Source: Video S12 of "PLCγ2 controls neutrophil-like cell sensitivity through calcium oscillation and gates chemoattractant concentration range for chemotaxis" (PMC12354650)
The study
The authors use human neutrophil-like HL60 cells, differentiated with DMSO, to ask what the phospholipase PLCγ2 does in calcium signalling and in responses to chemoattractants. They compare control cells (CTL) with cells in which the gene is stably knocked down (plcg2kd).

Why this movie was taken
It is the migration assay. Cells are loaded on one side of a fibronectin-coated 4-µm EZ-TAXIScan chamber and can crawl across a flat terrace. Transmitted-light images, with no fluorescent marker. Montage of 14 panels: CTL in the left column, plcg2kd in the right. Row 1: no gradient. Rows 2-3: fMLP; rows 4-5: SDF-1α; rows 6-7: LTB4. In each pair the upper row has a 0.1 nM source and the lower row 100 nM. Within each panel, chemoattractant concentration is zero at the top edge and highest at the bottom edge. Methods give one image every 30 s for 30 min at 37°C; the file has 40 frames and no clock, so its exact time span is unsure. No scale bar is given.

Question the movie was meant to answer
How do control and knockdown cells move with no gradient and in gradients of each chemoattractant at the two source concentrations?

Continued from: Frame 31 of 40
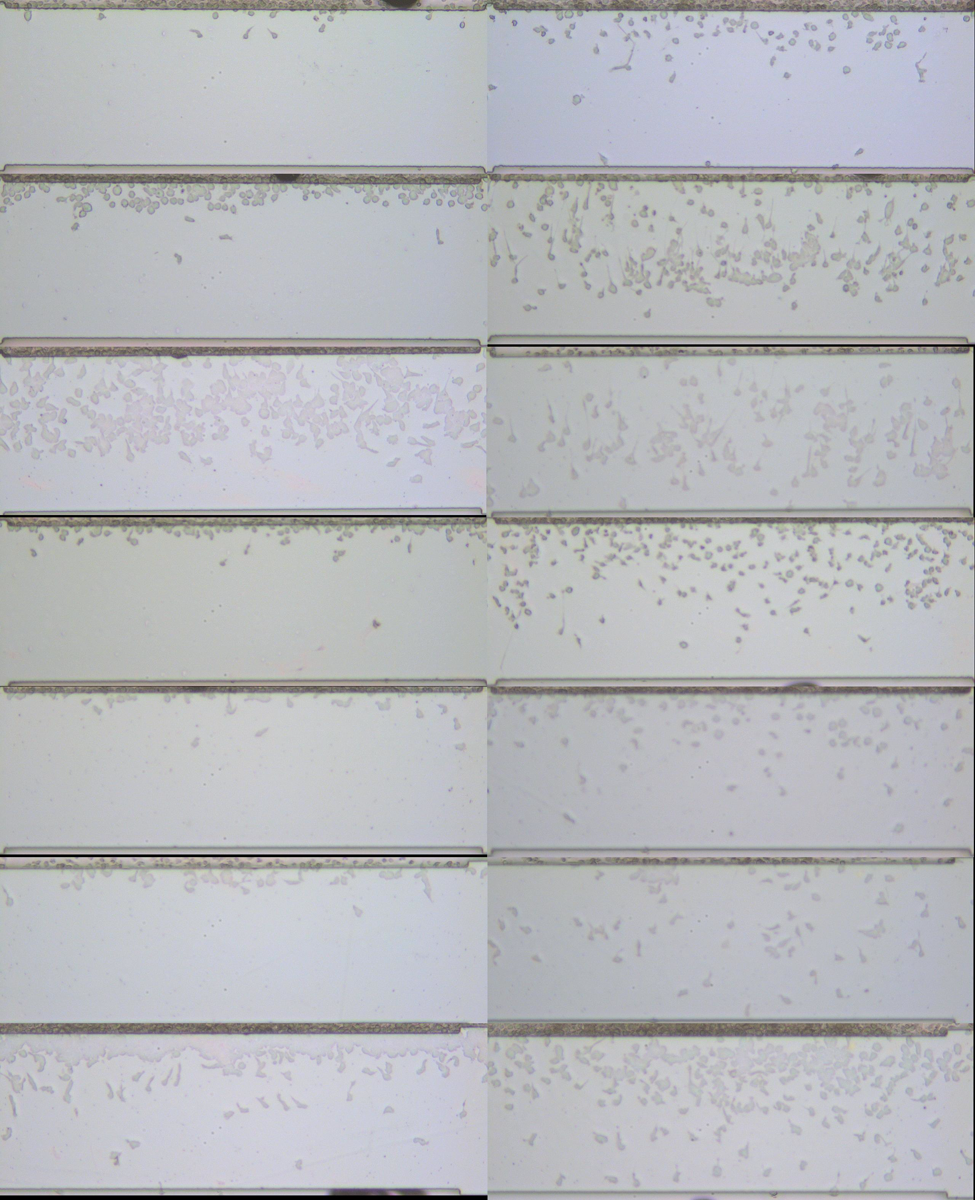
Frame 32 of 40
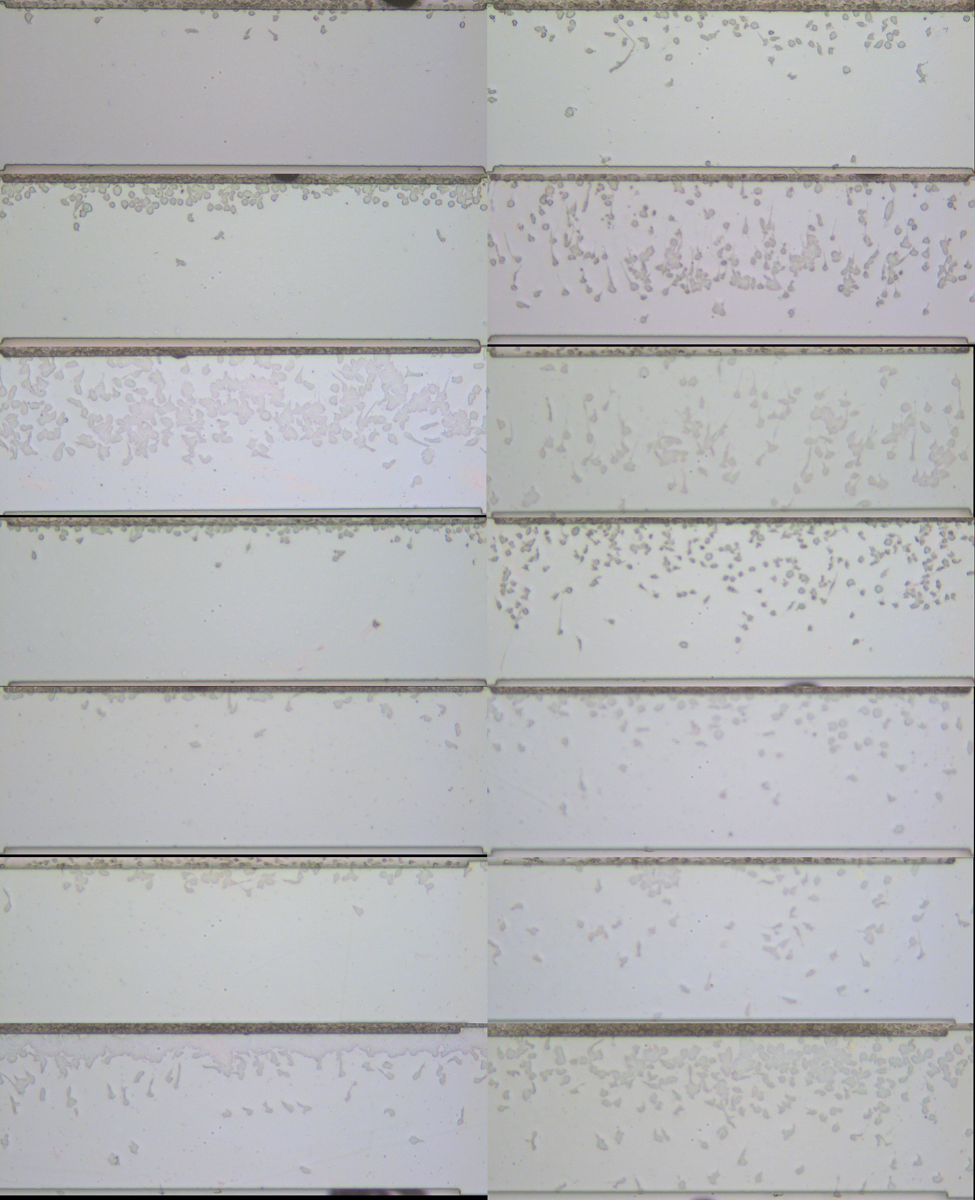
Rear retraction without forward gain is the clearest event this interval, now in a PLCγ2-depleted cell. In 100 nM SDF-1α, a leader that lay stretched obliquely pulls into a short, irregular body that ends slightly farther from the source, so its front probably gave way while the cell contracted, likely through myosin II. Nearby leaders differ: a couple step forward by up to about a cell length, another shifts back and sideways, and one far round cell stays put. Contraction and protrusion both work here, but steering remains loose, as in controls.

In 0.1 nM LTB4, most leading knockdown cells near the source only reshape, so their advance has slowed. The 0.1 nM fMLP front makes small steps. Several control leaders in 100 nM LTB4 shorten and inch ahead. At 0.1 nM, the tethered control retracts almost to the edge, completing its collapse, while the freed one barely moves.

Without a gradient, one knockdown cell straightens into a long strand while another moves outward and sideways, so depleted cells polarize without ligand.

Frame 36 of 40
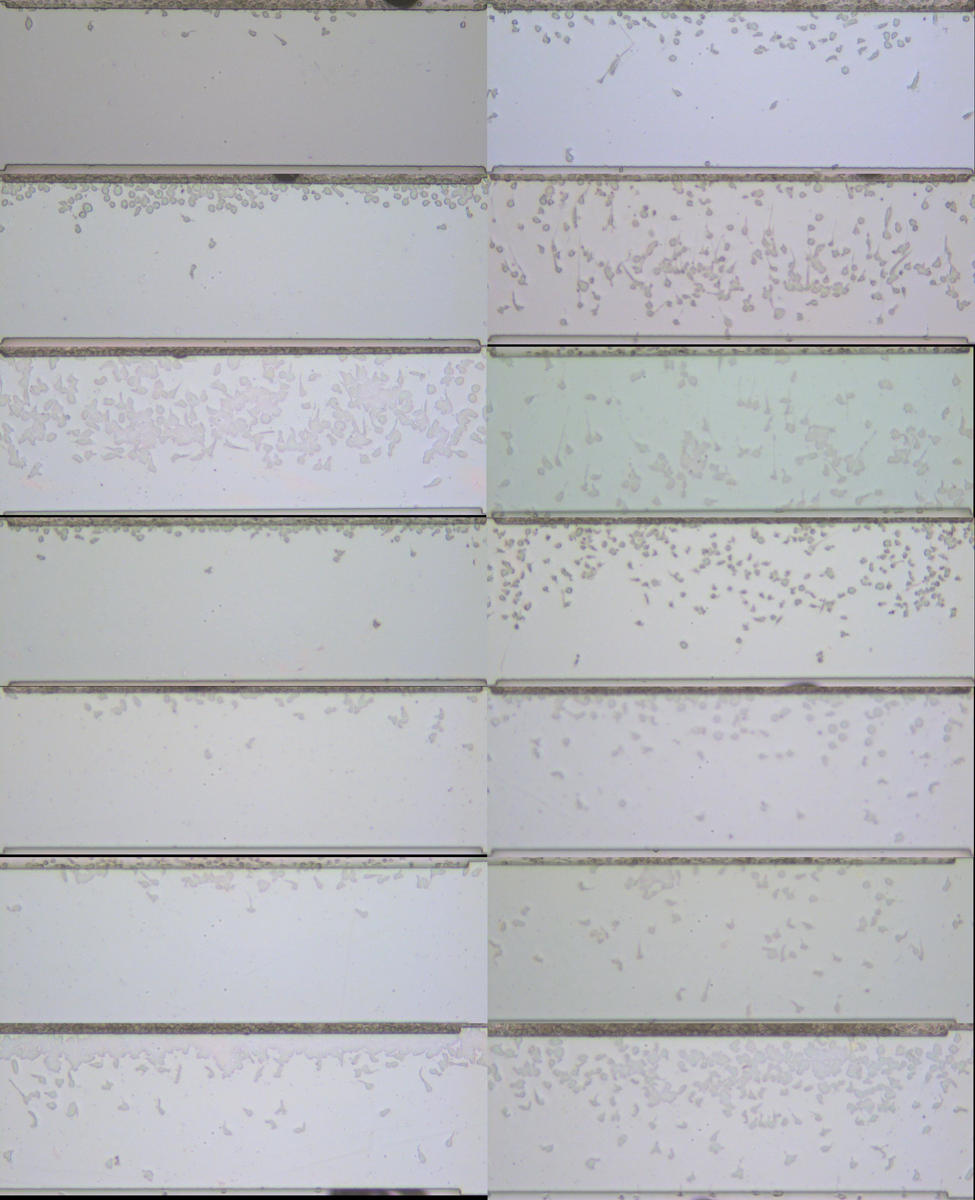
PLCγ2-depleted cells facing 100 nM fMLP are still turning polarity into travel, and more of them now lie near the source, ahead of most control leaders, which gain little. Some have reached the source boundary and flatten along it, as if their forward march ends where the terrace does. Very thin tails persist behind others, so slow rear release still costs speed without stopping them. At 0.1 nM, the knockdown band loosens further and its leaders edge on.

In LTB4, dose matters more for controls. At 100 nM, leaders of both genotypes advance by roughly a cell length or more. At 0.1 nM, the freed control cell barely moves while another puts out a small body on a thin stalk. Knockdown leaders there elongate toward the source, but one stays stretched with little gain, probably held by rear adhesions.

A few cells of both genotypes step forward in 100 nM SDF-1α, some partly sideways. Without a gradient, one compact knockdown cell covers about a quarter of the terrace and another about a fifth. Both change outline and show short tails on the way, so they are probably crawling, and forward displacement alone still does not prove chemotaxis.

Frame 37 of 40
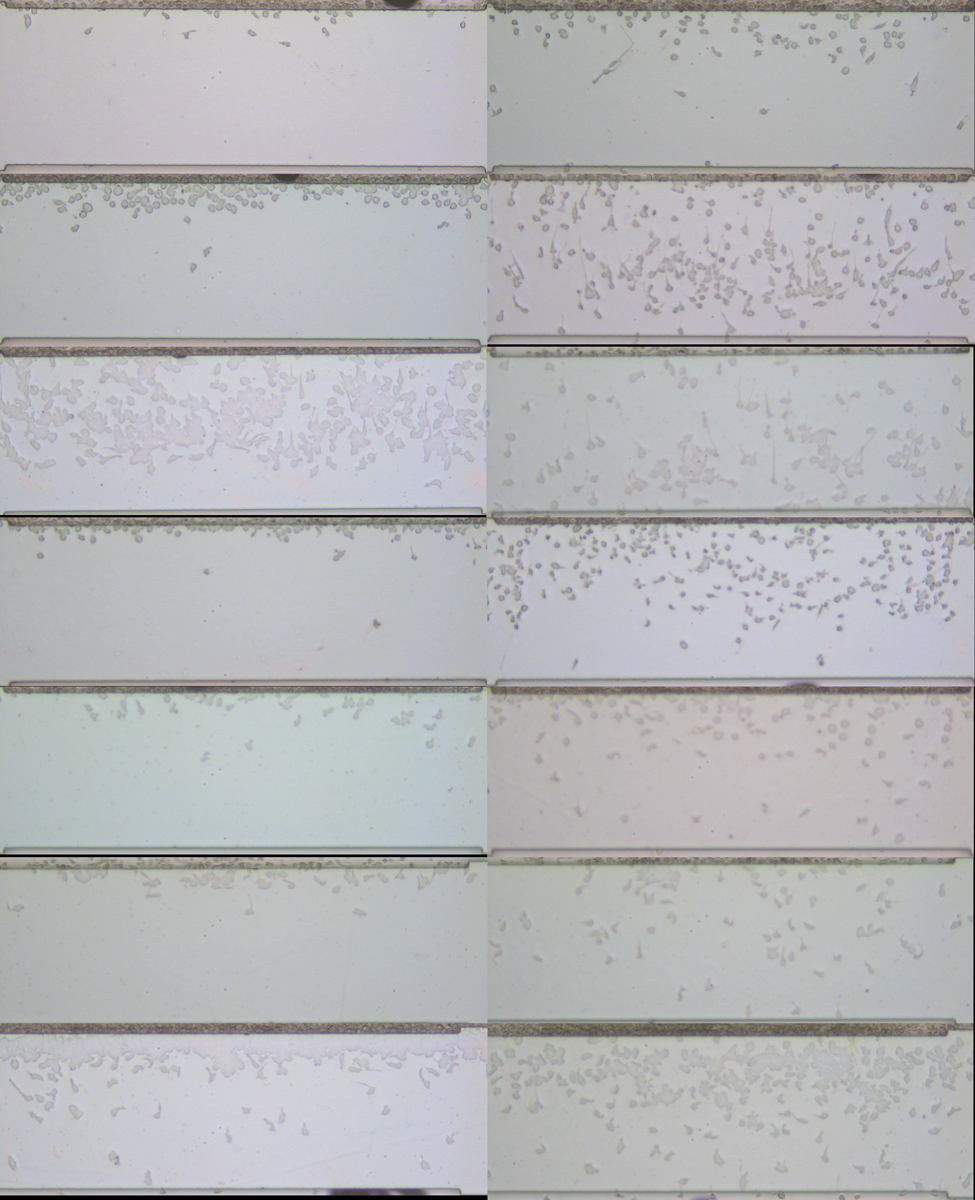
Without a gradient, PLCγ2-depleted cells still crawl on their own motility. One polarized cell mid-terrace rounds up as it moves on by about a cell length, partly sideways, and the cell that had crossed much of the terrace is now slipping over the far boundary. A long, polarized cell still stretches obliquely on an anchored tail, so shape change and travel both go on without ligand.

In 0.1 nM fMLP, two outlying control cells show both halves of the motility cycle: one advances by about a cell length while the one ahead shortens and slips slightly back. A third pulls in its tail. These controls can therefore protrude and contract, but do not sustain travel together.

At 100 nM fMLP, the foremost controls reshape in place, while some clustered knockdown cells loosen, probably as contacts and rear adhesions release. LTB4 and SDF-1α leaders mostly make small steps.

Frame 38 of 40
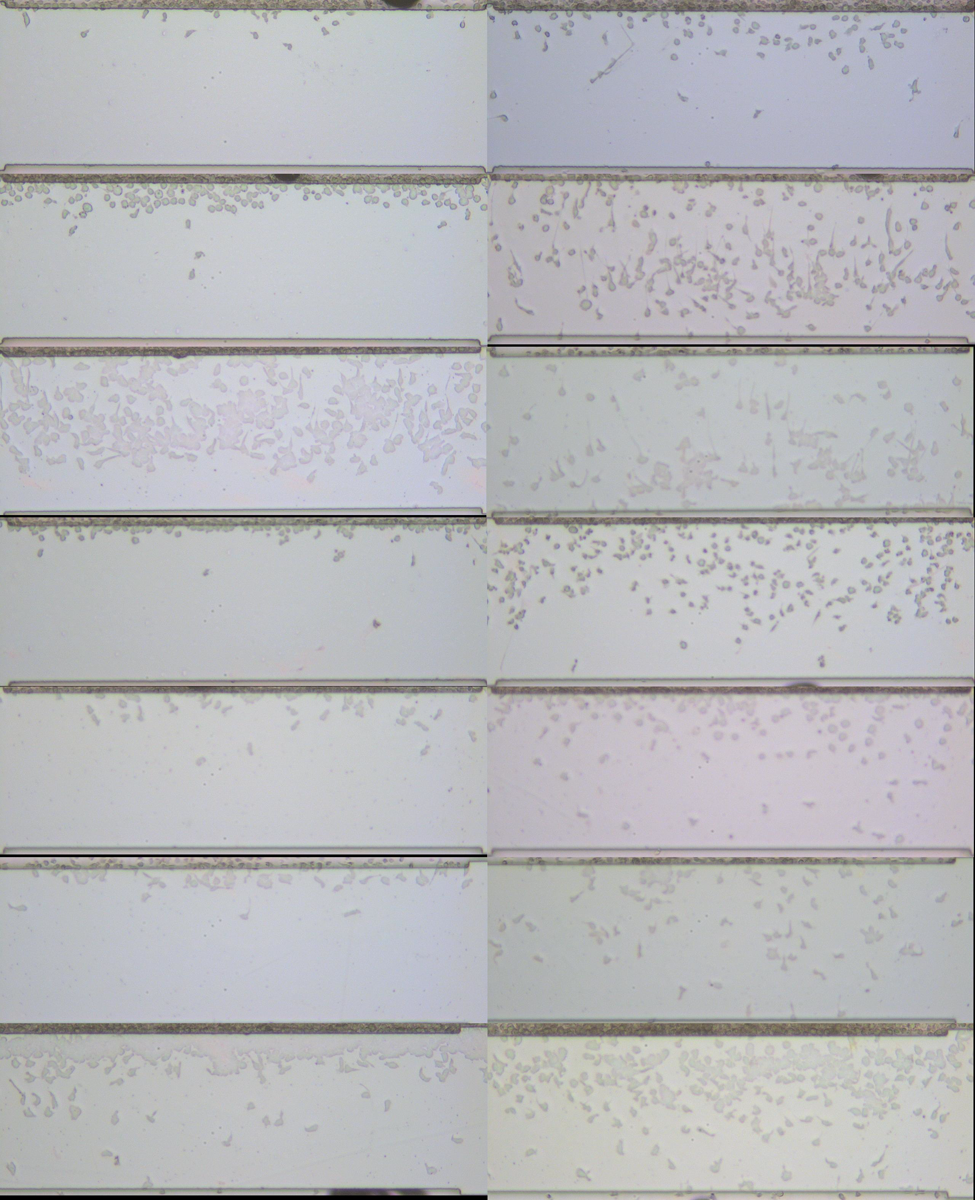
Control cells are now producing short, coordinated steps, but without the sustained drive that would carry them across. In 0.1 nM fMLP, the two outlying controls both edge toward the source, including the one that had just slipped back, so its front can rebuild after collapsing. In 100 nM SDF-1α, a branched control becomes compact and another lengthens along the gradient, each gaining a fraction of a cell length, as if competing fronts had briefly resolved into one.

In 0.1 nM LTB4, the small-bodied control on a thin stalk, a different cell from the one that collapsed to the edge, broadens its leading end and moves slightly outward; its front still works while the rear holds. The freed cell lies across the gradient and shifts mainly sideways. At 100 nM, more followers separate from the control margin.

Without a gradient, the mid-terrace knockdown crawler becomes irregular and moves on by less than a cell length. PLCγ2-depleted leaders in the fMLP and LTB4 chambers make only small steps.

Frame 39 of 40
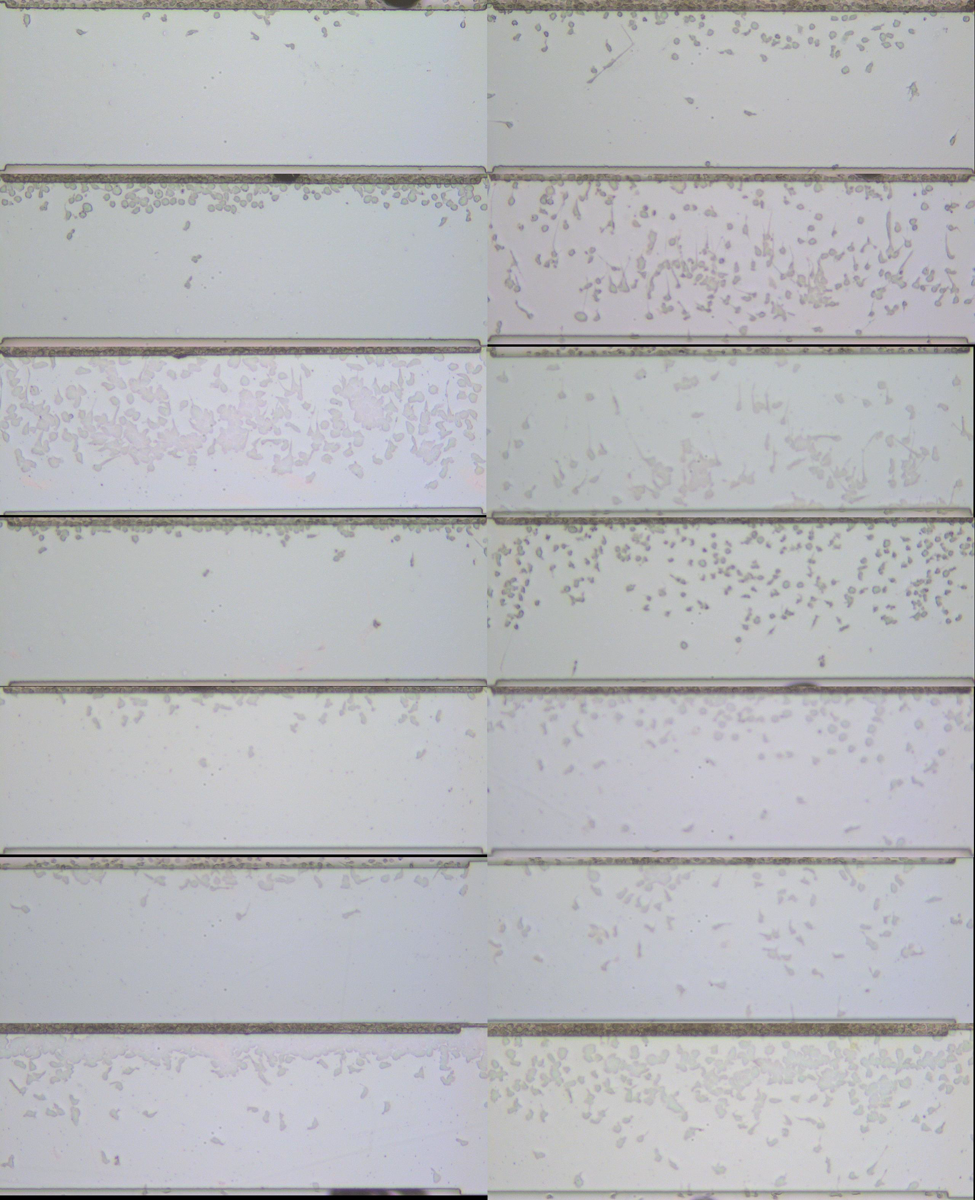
The cells now mostly spend their effort on reshaping, and only a few turn it into distance. In 0.1 nM fMLP, the leading outlying control takes another step toward the source, up to about a cell length, while its neighbour gains less. That second forward step shows that its rebuilt front can persist, even though most controls stay packed at the edge.

Among PLCγ2-depleted cells in 100 nM SDF-1α, one long cell shortens and slips slightly back, while a few others move forward by a fraction of a cell length, some partly sideways. Contraction there is probably still poorly coordinated with front drive. Knockdown leaders in 0.1 nM LTB4 largely hold position near the source, so polarity persists with little travel.

Without a gradient, the mid-terrace knockdown crawler elongates across the terrace and moves sideways by less than a cell length, having turned from its outward path. It is polarized and steering without ligand. The fMLP knockdown fronts change only modestly.

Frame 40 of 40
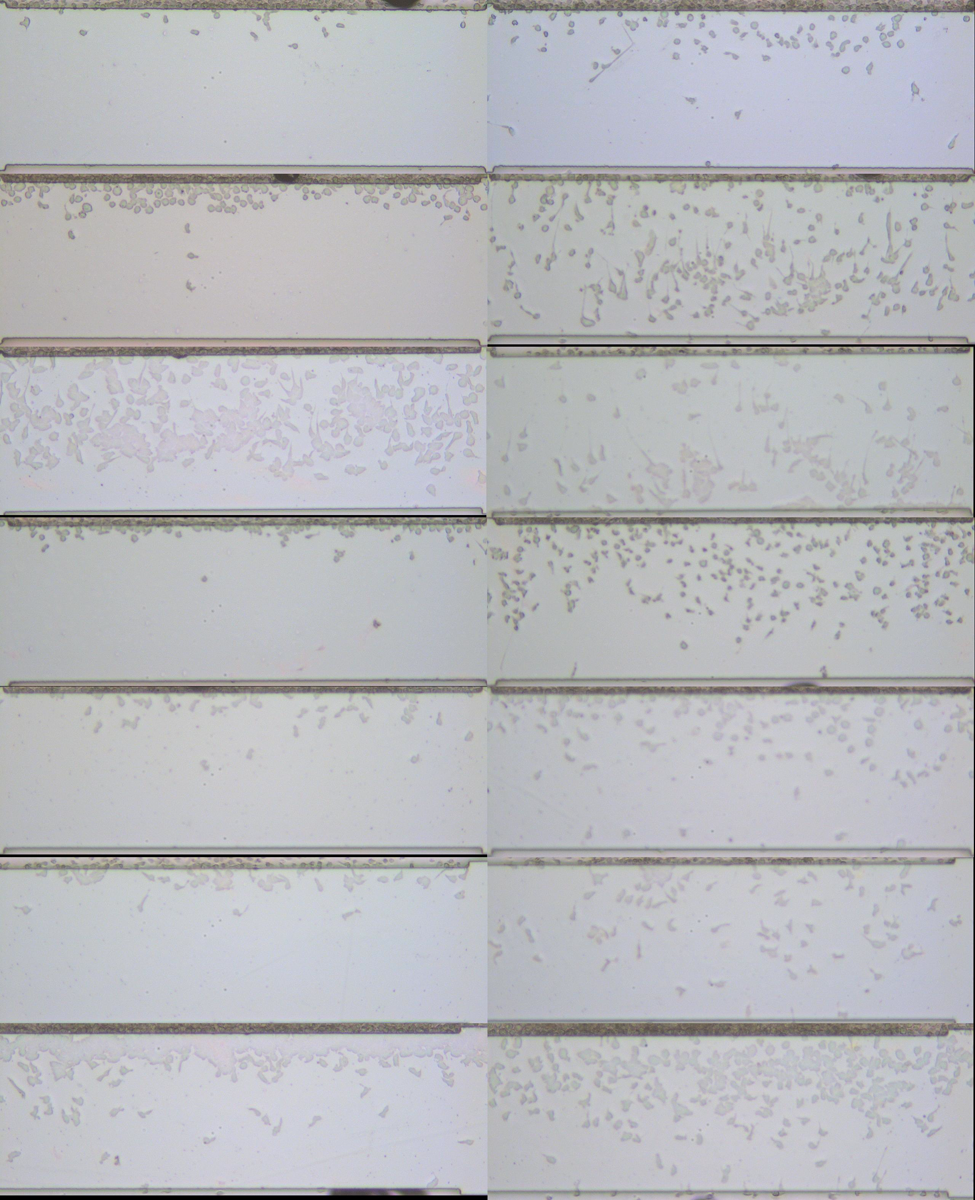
The cells end the movie mostly remodelling in place, so this last interval adds little distance. In 0.1 nM fMLP, the leading outlying control gains only a fraction of a cell length and its neighbour shifts slightly sideways. Among PLCγ2-depleted cells there, one near the front stretches into a long body with little advance, probably because its rear still holds. Without a gradient, the elongated mid-terrace knockdown cell compacts and moves about a cell length sideways, as expected without guidance.

By the end, depleted cells lie much farther out than controls at 0.1 nM for all three ligands, where almost no control passes the middle of the terrace. At 100 nM, both genotypes enter in fMLP and LTB4, so the contrast is smaller, while 100 nM SDF-1α draws few controls but several times as many depleted cells. Normal PLCγ2 levels are therefore not needed for polarity or travel, and may restrain low-dose responses. Unequal starts, early drift in 0.1 nM SDF-1α and ungraded motility prevent attributing all the extra distance to stronger chemotaxis, and calcium was not imaged here.

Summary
Differentiated HL60 cells sense chemoattractant through Gi-coupled receptors. In neutrophils, PI3K and Rac then build an actin front, and RhoA and myosin II retract the rear (PMC3808352). At frame 1 most cells lined the loading edge, although some knockdown cells were already out. By frame 7 cells were spreading and leaders were emerging. By frame 18 the PLCγ2-depleted band in 0.1 nM fMLP had left the edge as a travelling front, while most controls stayed packed. It then broke into clusters and tailed single cells (frames 24-32). In 100 nM fMLP, controls led at frame 18, the genotypes were about level at frame 24, and knockdown leaders were ahead by frame 29. In 100 nM LTB4 the first leaders of both genotypes crossed the terrace by about frame 22. Net travel depended on a persistent front and a rear that released; a tethered control in 0.1 nM LTB4 collapsed back to the edge (frames 29-33). By frame 40 most cells were reshaping in place. At one image per 30 s, frames 18 and 40 fall near 8.5 and 19.5 min, but the timing is unconfirmed.

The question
The movie answers this partly. Without a gradient, more knockdown cells are out from the start, and several crawl across the terrace in varied directions (frames 9-24, 29-40); a few controls also come off the edge late but cover only about a fifth of the terrace. At 0.1 nM, knockdown cells enter farther and in greater numbers for all three ligands, while almost no control passes half-way (frames 18-40). At 100 nM, both genotypes enter in fMLP and LTB4. Similar amounts of fMLP cells pass half-way, but about four times as much knockdown cell area lies in the quarter nearest the source. In LTB4 about three times as much knockdown area passes half-way, mainly because more cells enter. In 100 nM SDF-1α few controls enter and several times as many knockdown cells do. PLCγ2 depletion thus preserves crawling and may raise basal motility and low-dose responses. A possible route, not visible here, is weaker calcium-promoted Ras inactivation by CAPRI: neutrophil-like cells depleted of CAPRI have higher basal Ras activity and chemotax better in weak gradients but worse in strong ones (PMC9630474). No such high-dose loss of entry is evident here. Unequal starts, passive transport in 0.1 nM SDF-1α at frames 1-3 and single panels leave speed, directionality and chemotactic gain unresolved.

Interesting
1. The fMLP knockdown band leaves the edge together, with a sparser zone behind it (frames 18-24). fMLP-activated neutrophils release LTB4 that attracts others (PMC4711796); such relay, or local ligand depletion, could coordinate the band. The collective advance is clear, the cause a guess. Test with BLT1 or LTB4-synthesis blockers and with gradient imaging.

2. Many knockdown cells in fMLP drag long, thin tails yet still advance (frames 18-40). PLCγ2 has been linked to integrin functions in neutrophils, and macrophages lacking it adhere and migrate less, even without a stimulus (PMC8494732), the opposite of the greater entry here. Depletion might slow rear release, but confidence is moderate for the tails and low for the mechanism, since controls also form tails. Measure tail lifetimes with calcium, myosin and adhesion imaging, PLCγ2 rescue, and different fibronectin densities.

3. Controls in 100 nM LTB4 keep a flat, continuous margin, present from frame 1, while a minority leave as leaders (frames 7-40); the knockdown margin breaks up more. Controls may vary in receptor level or adhesion, or crowded cells may hold each other back. The split is clear, the cause uncertain. Test by tracking cells with BLT1 and integrin reporters at several loading densities.

